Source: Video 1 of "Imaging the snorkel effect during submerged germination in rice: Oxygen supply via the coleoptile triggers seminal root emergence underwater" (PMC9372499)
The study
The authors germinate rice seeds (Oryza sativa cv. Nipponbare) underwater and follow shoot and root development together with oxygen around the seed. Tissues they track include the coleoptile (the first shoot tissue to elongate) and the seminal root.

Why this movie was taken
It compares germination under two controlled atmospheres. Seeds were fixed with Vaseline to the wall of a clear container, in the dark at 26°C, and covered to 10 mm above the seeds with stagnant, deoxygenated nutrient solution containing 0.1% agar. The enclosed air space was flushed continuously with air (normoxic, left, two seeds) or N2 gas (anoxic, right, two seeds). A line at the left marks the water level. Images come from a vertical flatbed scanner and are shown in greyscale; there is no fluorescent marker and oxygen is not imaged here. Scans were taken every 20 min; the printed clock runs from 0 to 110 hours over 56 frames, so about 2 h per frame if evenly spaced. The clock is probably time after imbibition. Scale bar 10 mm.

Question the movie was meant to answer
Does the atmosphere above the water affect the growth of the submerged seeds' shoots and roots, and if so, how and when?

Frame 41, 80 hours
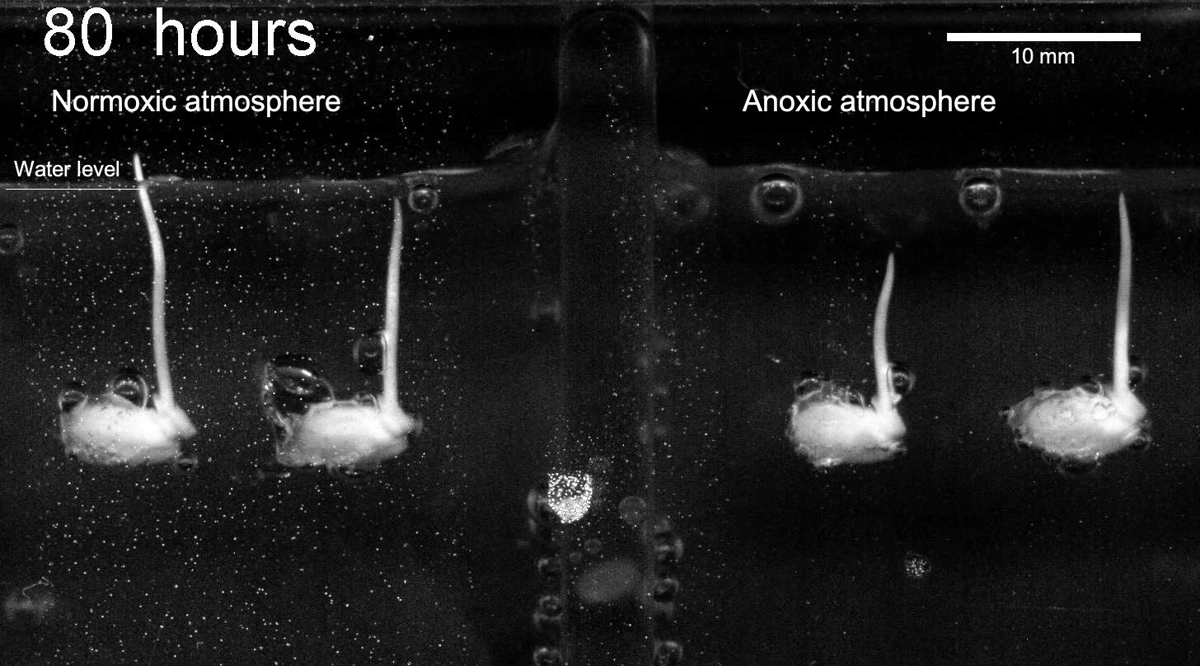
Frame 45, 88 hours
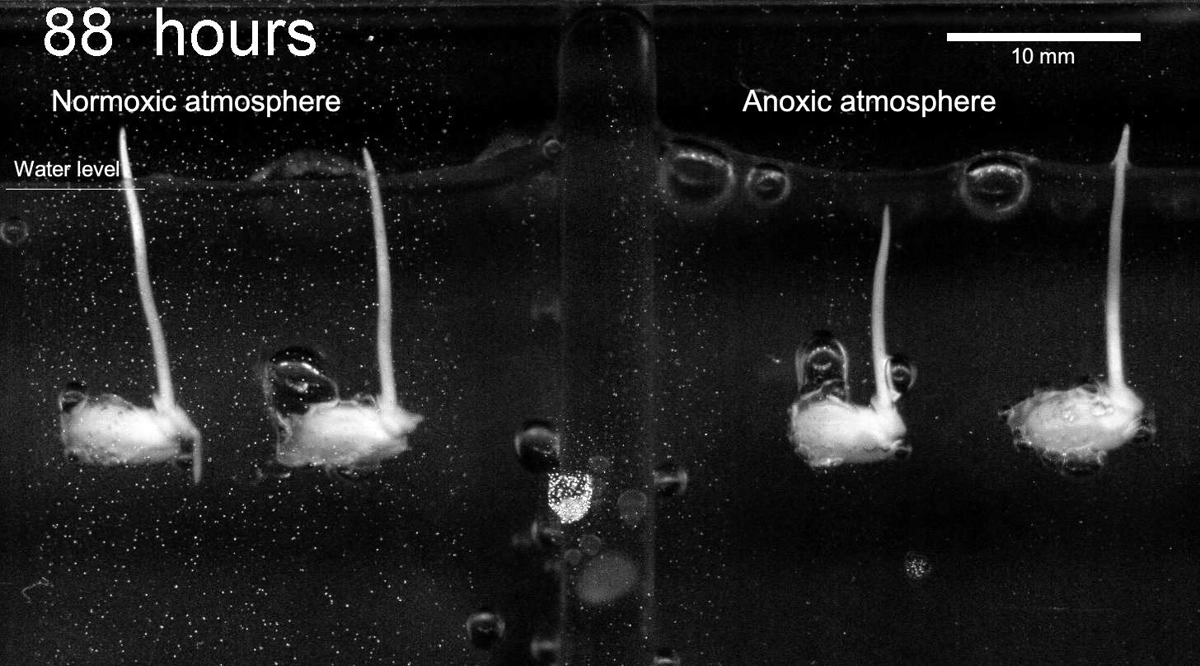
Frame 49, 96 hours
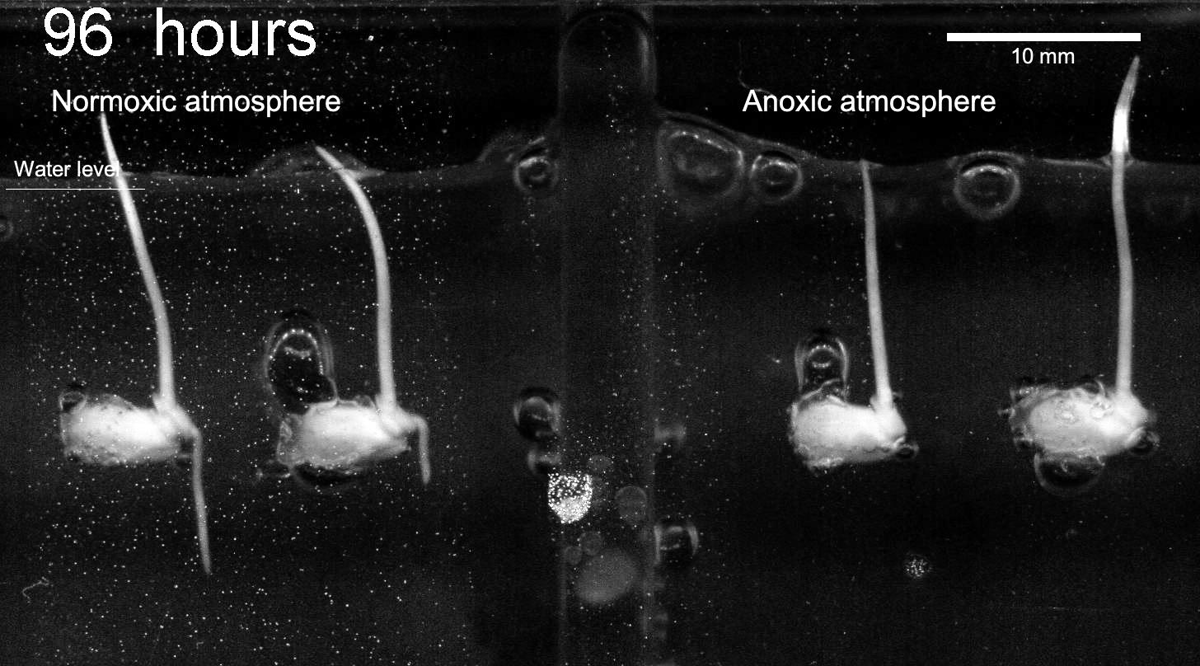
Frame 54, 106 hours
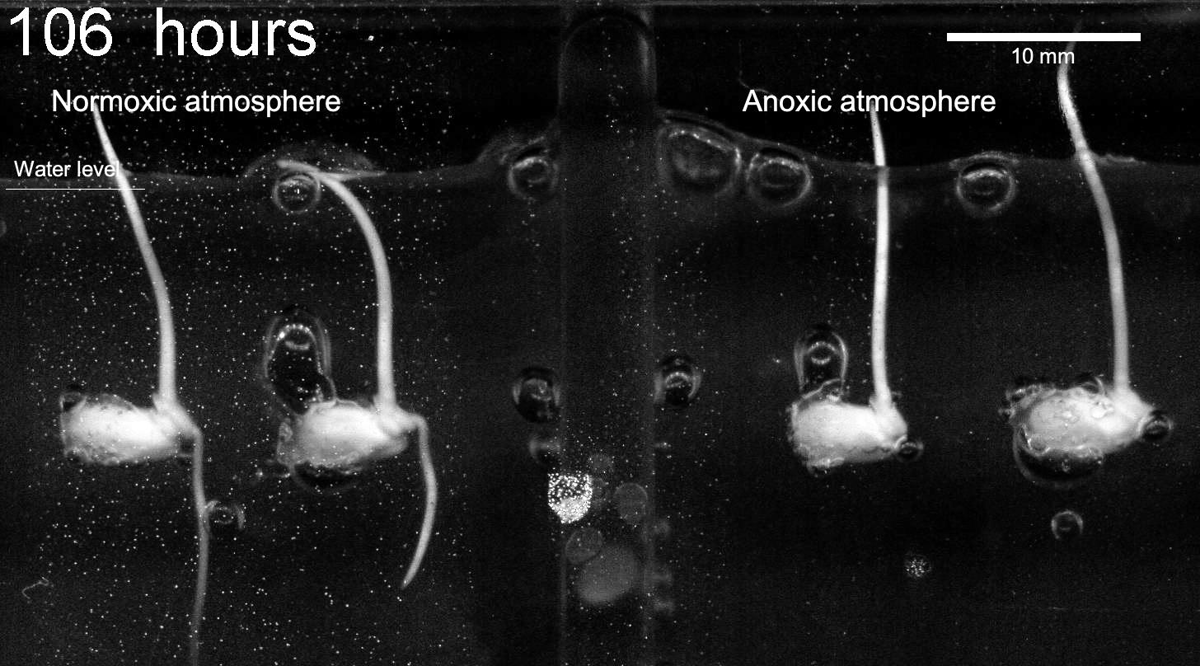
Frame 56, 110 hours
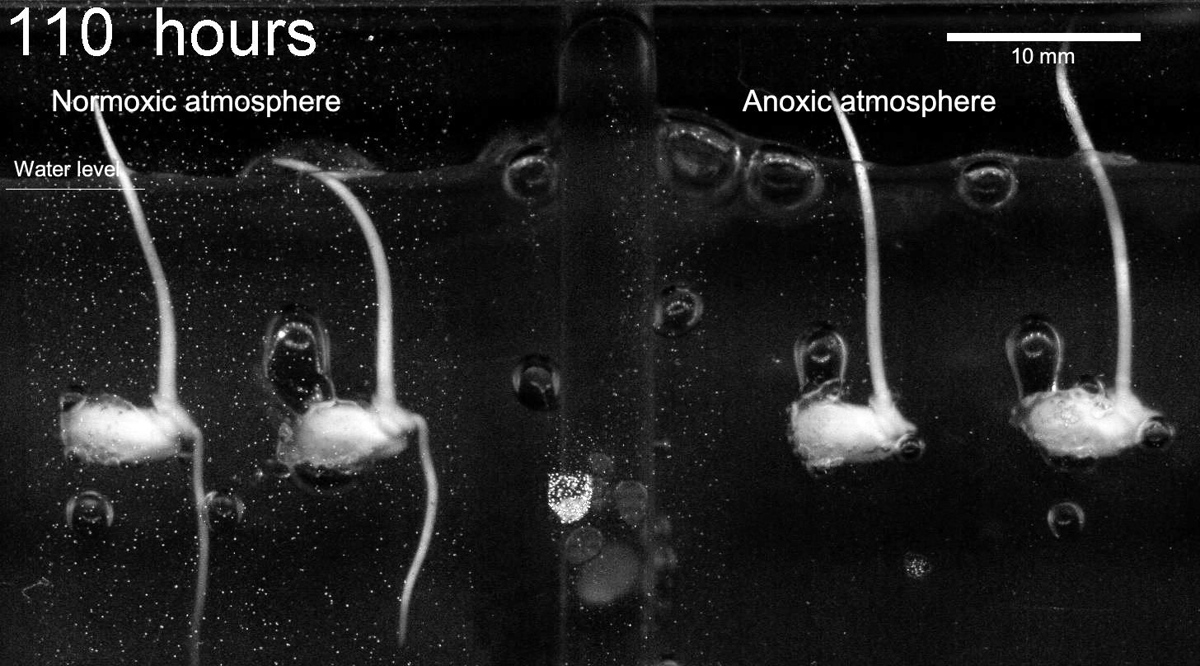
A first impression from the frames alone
Both N2 embryos begin projecting at about the same clock time, although their shoots emerged 10-12 h apart. Seen in frames: the two N2 coleoptiles reach the gas at about 84-86 h and 96 h, yet both embryo ends become pointed only around 104-110 h. Under air, each embryo end changes soon after its own shoot emerges. Inference: the late N2 projections may follow seed age, or something the two seedlings share such as a trace of oxygen in the chamber, rather than emergence itself. A slow, oxygen-independent programme that swells the coleorhiza would fit. Identity is uncertain because the points are only about 0.5 mm long and bubbles sit next to them.

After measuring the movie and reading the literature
Late root points appear under nitrogen too
Three of four rice seeds kept under nitrogen pushed out a small root-like point about four days after wetting, but whether seed age or the time the shoot reached the surface sets this moment cannot be told from four seeds.

The tests that would decide this finding cannot be run on these films: no oxygen reading in the nitrogen chamber is reported, no nitrogen embryo was sectioned, only one water depth was used, and recording stops at 110 h. What follows is timing in four seeds.

Submerged rice first raises a coleoptile; once its tip meets air, the seminal root emerges. The first reader saw both nitrogen embryos begin to project together, although their shoots surfaced 10-12 h apart.

The projections are real in 3 of 4 nitrogen seeds over two movies. In the main movie the left seed surfaces at 96 h and its outline jumps to 0.25 mm at 108 h and 0.54 mm at 110 h at every threshold, clear of the bubble. The right seed surfaces at 84 h, and a clear point grows from about 102-104 h to about 0.7 mm. These starts lie 4-5 h apart, against 12 h for surfacing. One measurement speaks against even this: the right outline rises slowly from about 90 h, perhaps by rotation, and if that is the start, the timing is not shared. Air-grown seeds, measured alike, project about 4-5 h after surfacing.

In Video 2 one nitrogen seed surfaces at 82-84 h and projects from 102-104 h. Its neighbour surfaces at 98-102 h and stays flat to the end. So near-shared timing holds in one of two chambers. This does not rule out a seed-age programme: the flat seed was slow and was followed only about 2 h past the latest start elsewhere, and for less than or about the shortest nitrogen lag, 12 h. A variable delay after surfacing, a clock differing between seeds, and a shared chamber event all remain.

I favour delayed root emergence on traces of oxygen, as inference. The order of starts follows surfacing, the cones resemble early air-grown roots, and the solution was hypoxic, not anoxic. Against it, the lags vary from 12 to 20 h. Whether the points are root tip or coleorhiza is untested.

The paper already plots late nitrogen root length in Figures 2C and 3C, while its text says no roots emerged. A review I opened describes delayed radicle emergence under low oxygen. What remains new is single-seed timing, too sparse to choose a cause. The mismatch between plot and text is the more useful point.

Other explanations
1. Seed-age or slow oxygen-independent programme, about 25%. For: three N2 starts lie within 102-108 h. Against: the fourth is flat to 110 h. This is weak evidence, because it outlasts the latest start by only about 2 h and that seed was slow; a per-seed developmental clock survives.
2. Chamber-wide event such as a trace oxygen rise near 100 h, about 15%. For: near-shared starts in the main chamber. Against: 1 of 2 seeds in the Video 2 chamber did not respond, though it surfaced only at 98-102 h and may still have been within its delay. Video 2 was disturbed at 92 h (0.3 px step, bubbles rearranged), so a leak there is possible.
3. Coleorhiza swelling without root tip, about 10% (a question of tissue, separate from timing). For: no downward bend, 0.5-0.8 mm; slow rise of the right embryo from about 90 h. Against: air-grown roots look the same at that length.
4. Bubble edge, Vaseline or drift, below 3%. Against: left point threshold-independent and separate from the bubble, Video 2 seed 1 repeats it, marker stable.

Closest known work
PMC9372499 (source, opened) is nearest: it plots the delayed mean N2 root length for the same experiments. PMC7465159 (opened, passages): review stating that radicle emergence is delayed under oxygen shortage; no single-seed timing in the passages read. PMC8838265 and PMC4981591 (not opened, abstracts only): low-oxygen germination in cereals; coleorhiza as barrier to the radicle. Kordan 1974 and Narsai 2017 known only through the source paper.
Left as new: only the single-seed start times against surfacing, in four seeds, which do not decide between the explanations.

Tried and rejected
Bubble edge rejected for the left main seed and Video 2 seed 1; it does spoil low-threshold values of the right main seed at 94-96 h. Repeated frames and main-movie drift tested and rejected. Video 2 baseline before 92 h rejected because of the step; replaced by 92-98 h. One script failed and was rerun. The switched right-hand seeds of Video 2 were not used for N2 timing because air was admitted at 93 h. Automated tip height was unreliable near text and bubbles, so surfacing was read by eye. The firmer wording that seed age alone is ruled out was withdrawn: one slow seed, 2 h past the latest start, cannot carry it. Not possible here: oxygen in the gas, sections, several depths, frames past 110 h.

